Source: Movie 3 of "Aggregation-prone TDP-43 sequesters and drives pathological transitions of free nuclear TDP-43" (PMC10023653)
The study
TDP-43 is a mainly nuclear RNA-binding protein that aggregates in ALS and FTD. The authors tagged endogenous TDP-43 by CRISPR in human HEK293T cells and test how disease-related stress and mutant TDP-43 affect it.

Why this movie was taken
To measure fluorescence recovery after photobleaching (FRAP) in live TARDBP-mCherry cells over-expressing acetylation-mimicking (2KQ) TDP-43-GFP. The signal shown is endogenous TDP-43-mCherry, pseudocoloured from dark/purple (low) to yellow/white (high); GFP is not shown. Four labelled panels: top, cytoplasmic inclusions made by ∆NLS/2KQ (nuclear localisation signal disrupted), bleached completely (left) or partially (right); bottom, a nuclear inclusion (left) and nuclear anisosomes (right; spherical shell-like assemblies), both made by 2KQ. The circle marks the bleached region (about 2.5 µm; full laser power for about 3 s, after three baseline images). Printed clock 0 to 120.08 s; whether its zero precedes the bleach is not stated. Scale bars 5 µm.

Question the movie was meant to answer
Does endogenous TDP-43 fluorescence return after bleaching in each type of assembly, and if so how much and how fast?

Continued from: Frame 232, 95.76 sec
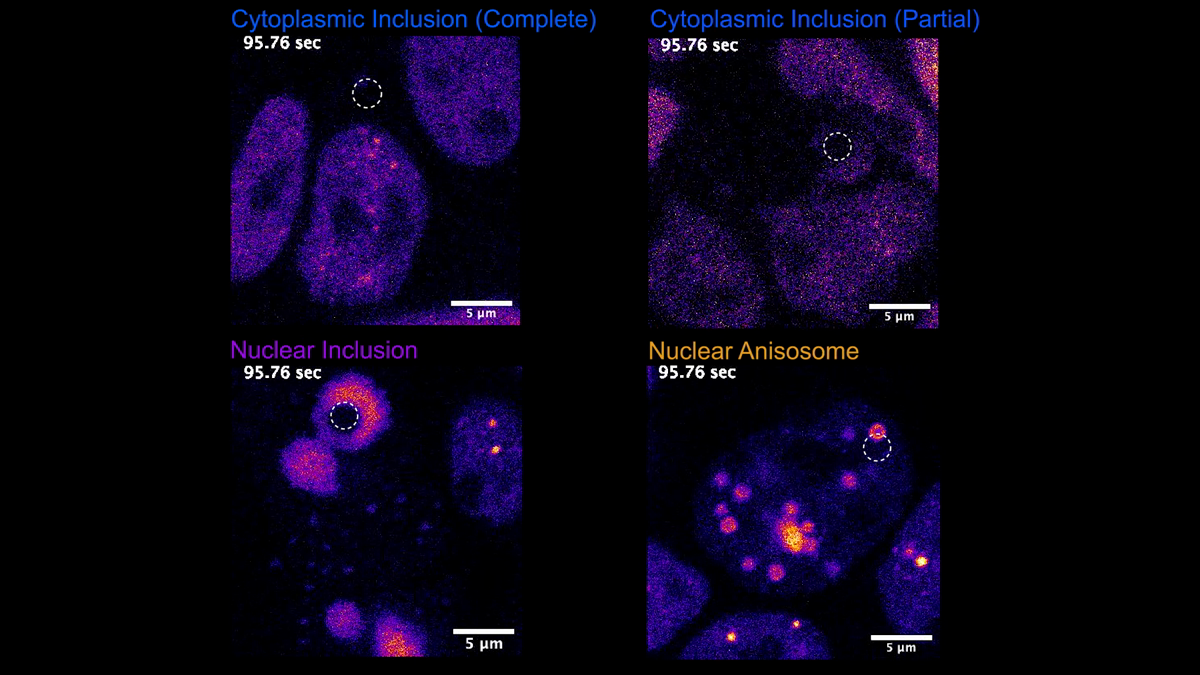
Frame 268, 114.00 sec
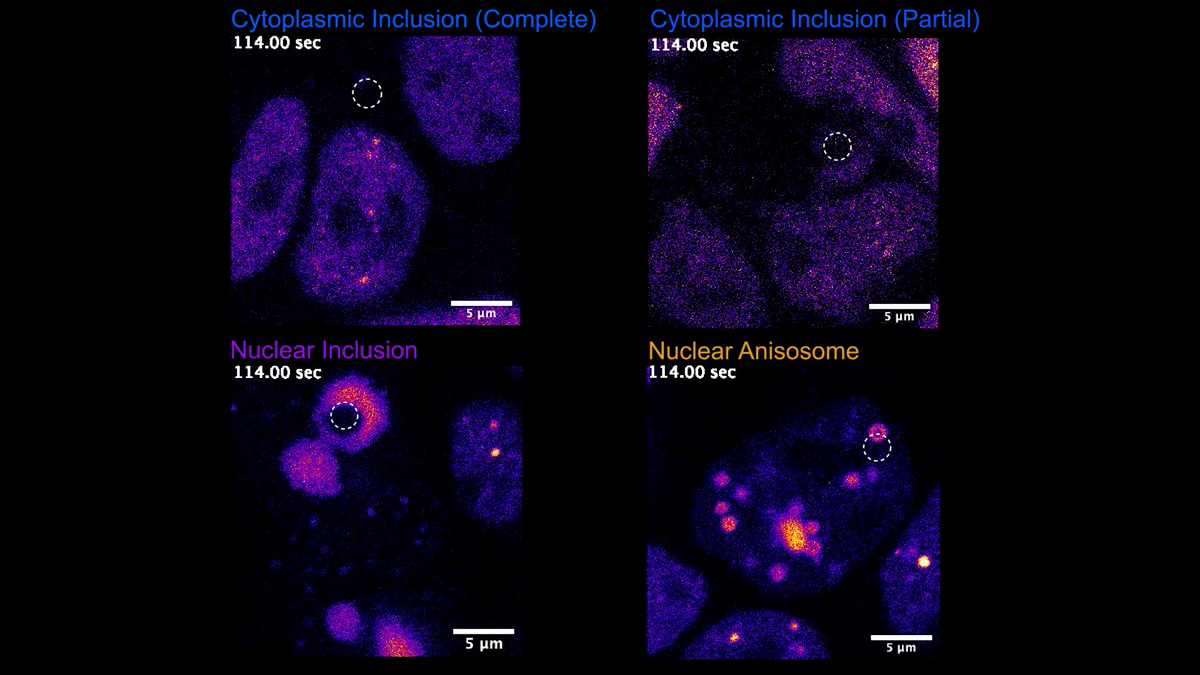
The bleached anisosome remains at its exchange plateau relative to the nucleus: its shell still surrounds a dimmer centre, without sustained growth or gain, while imaging bleach dims everything around it. A faint body becomes clearer beside a separate anisosome. It occupies the place of the off-target anisosome that lost about half its signal in the bleach and later almost faded from view, so it is probably the same body returning to the focal plane rather than one newly formed or budded off. In the cluster near the opposite nuclear edge one anisosome fades while others become clearer, and two more farther along that edge also fade, again suggesting separate movements.

The nuclear inclusion's hole is still sharp about 109 s after the first post-bleach image, and its crescent remains graded. The inclusion, its neighbour and nearby foci have drifted together by nearly half a micrometre, so the brighter margin now just inside one side of the circle is displacement, not refilling. Most of its TDP-43 is therefore immobile on this timescale, though exchange over many minutes or hours remains possible. The partly bleached cytoplasmic inclusion also stays dark, and the faint body beside the other circle has gained nothing clear, but weak signal and sparse surroundings make these less decisive. The recruited endogenous protein thus turns over within tens of seconds in the anisosome but is largely held in the inclusions.

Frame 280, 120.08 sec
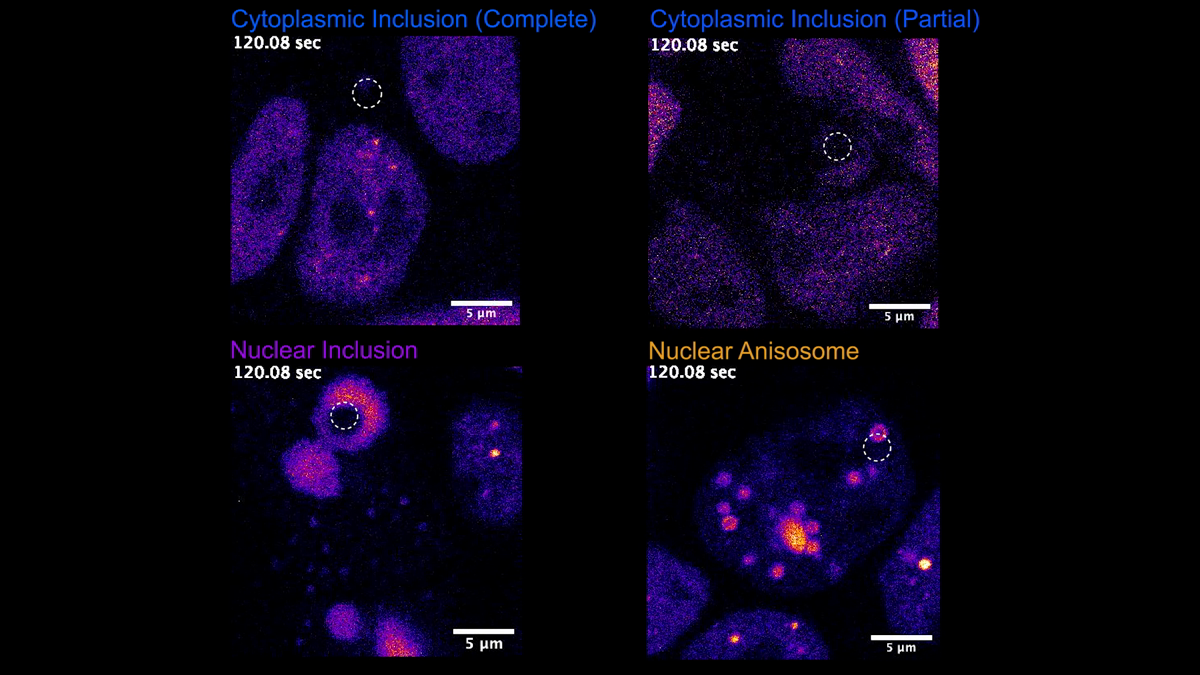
The system ends where it had settled, with the bleached anisosome at its relative exchange plateau and the nuclear inclusion still closed to visible exchange. The anisosome keeps a shell around a dimmer centre, dimmer than at its peak but still holding its share of a nucleus that has faded too. In the cluster near the opposite nuclear edge, one anisosome becomes slightly brighter and more compact over these 6 s while two beside it dim. These opposing changes again suggest separate movement through the focal plane, though they could also reflect local transfer of TDP-43.

The nuclear inclusion's hole remains sharp about 115 s after the first post-bleach image, beside a crescent that has faded in step with the unbleached inclusion next to it. The partly bleached cytoplasmic inclusion stays dark inside its faint rim. In the completely bleached case, a faint body still lies across the circle's edge, probably the displaced inclusion with a small recovered fraction.

Endogenous TDP-43 recruited by 2KQ is therefore largely exchangeable in this anisosome but effectively trapped in the nuclear inclusion, and mostly trapped in the cytoplasmic ones. With one example per condition, exact recovered fractions need measured curves corrected for background, drift and imaging bleach.

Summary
TDP-43 normally fills the nucleus. Here, 2KQ variants drew endogenous TDP-43-mCherry into assemblies that held it very differently. Three baseline images (0 to 3.04 s) showed stable assemblies, and by 4.56 s bleaching had darkened the targets. The anisosome lost more than half its signal, as did or nearly did some neighbours outside the circle. It was brighter within about 3 s, neared its pre-bleach total around 20 s and levelled off at about 25-30 s. Unbleached protein probably came from the nucleoplasm, as in other 2KQ cells [PMC13553071], and settled into the shell, leaving its centre dimmer.

The nuclear inclusion kept a sharp hole beside a bright crescent until 120.08 s, so its TDP-43 was probably held in a solid-like network. The partly bleached cytoplasmic inclusion regained about a tenth of its signal. The completely bleached one probably drifted about 1 µm to the edge of its circle and returned as a faint body. Everything dimmed gradually under repeated imaging, so the anisosome's plateau is relative to its surroundings.

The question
The movie answers partly: clearly on whether signal returns in the nuclear assemblies, less so on amounts and rates. The anisosome recovers substantially, halfway within about 10 s and fully, relative to its nucleus, within about 20 s of the first post-bleach image (compare 3.04, 4.56, 22.80 and 41.04 s); its later overshoot shows that focal movement contributes. The nuclear inclusion shows no recovery through about 115 s, once a drift of about half a micrometre is allowed for (4.56, 41.04, 95.76 and 120.08 s). The cytoplasmic inclusions recover little: about a tenth after partial bleaching, and perhaps a third of the original signal after complete bleaching if the faint body at the circle's edge is the same inclusion. A fixed circle would miss much of that. These fractions are estimates from a pseudocoloured display; exact values and half-times need replicates and raw curves corrected for background, drift and imaging bleach.

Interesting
The bleach dimmed anisosomes outside the circle, some by about half, at the same moment as the target. Light spread explains this better than mixing around one shell, because separate bodies and the rim of a poorly mobile cytoplasmic inclusion also dimmed. The off-target anisosome on the other side of the circle did not recover as the target did. It may have left the focal plane, or anisosomes may differ in mobility. Bleaching several per nucleus with three-dimensional imaging would separate these. High confidence in the dimming, low in a mobility difference.

The completely bleached cytoplasmic inclusion seems to hold a small exchangeable fraction, visible within about 12 s and then steady. A mobile minority on a trapped core would explain this, but so would out-of-focus unbleached protein moving into view. Tracking the inclusion in its GFP channel would decide. Moderate confidence in the faint body, low in the mechanism.

Anisosomes touching the large bright body kept separate outlines throughout. Their surfaces may resist coalescence, or the large body may be a different, less fluid material; overlap in depth could also mimic contact. Three-dimensional imaging and bleaching of each partner would test this. Moderate confidence.

Little diffuse endogenous TDP-43 surrounds the nuclear inclusions, compared with the neighbouring nucleus. Trapping may deplete functional protein, causing splicing defects, although low initial expression could contribute. Sorting cells by assembly type and measuring soluble TDP-43 and cryptic exons it normally represses would test this. Moderate confidence in depletion, low in its consequence.

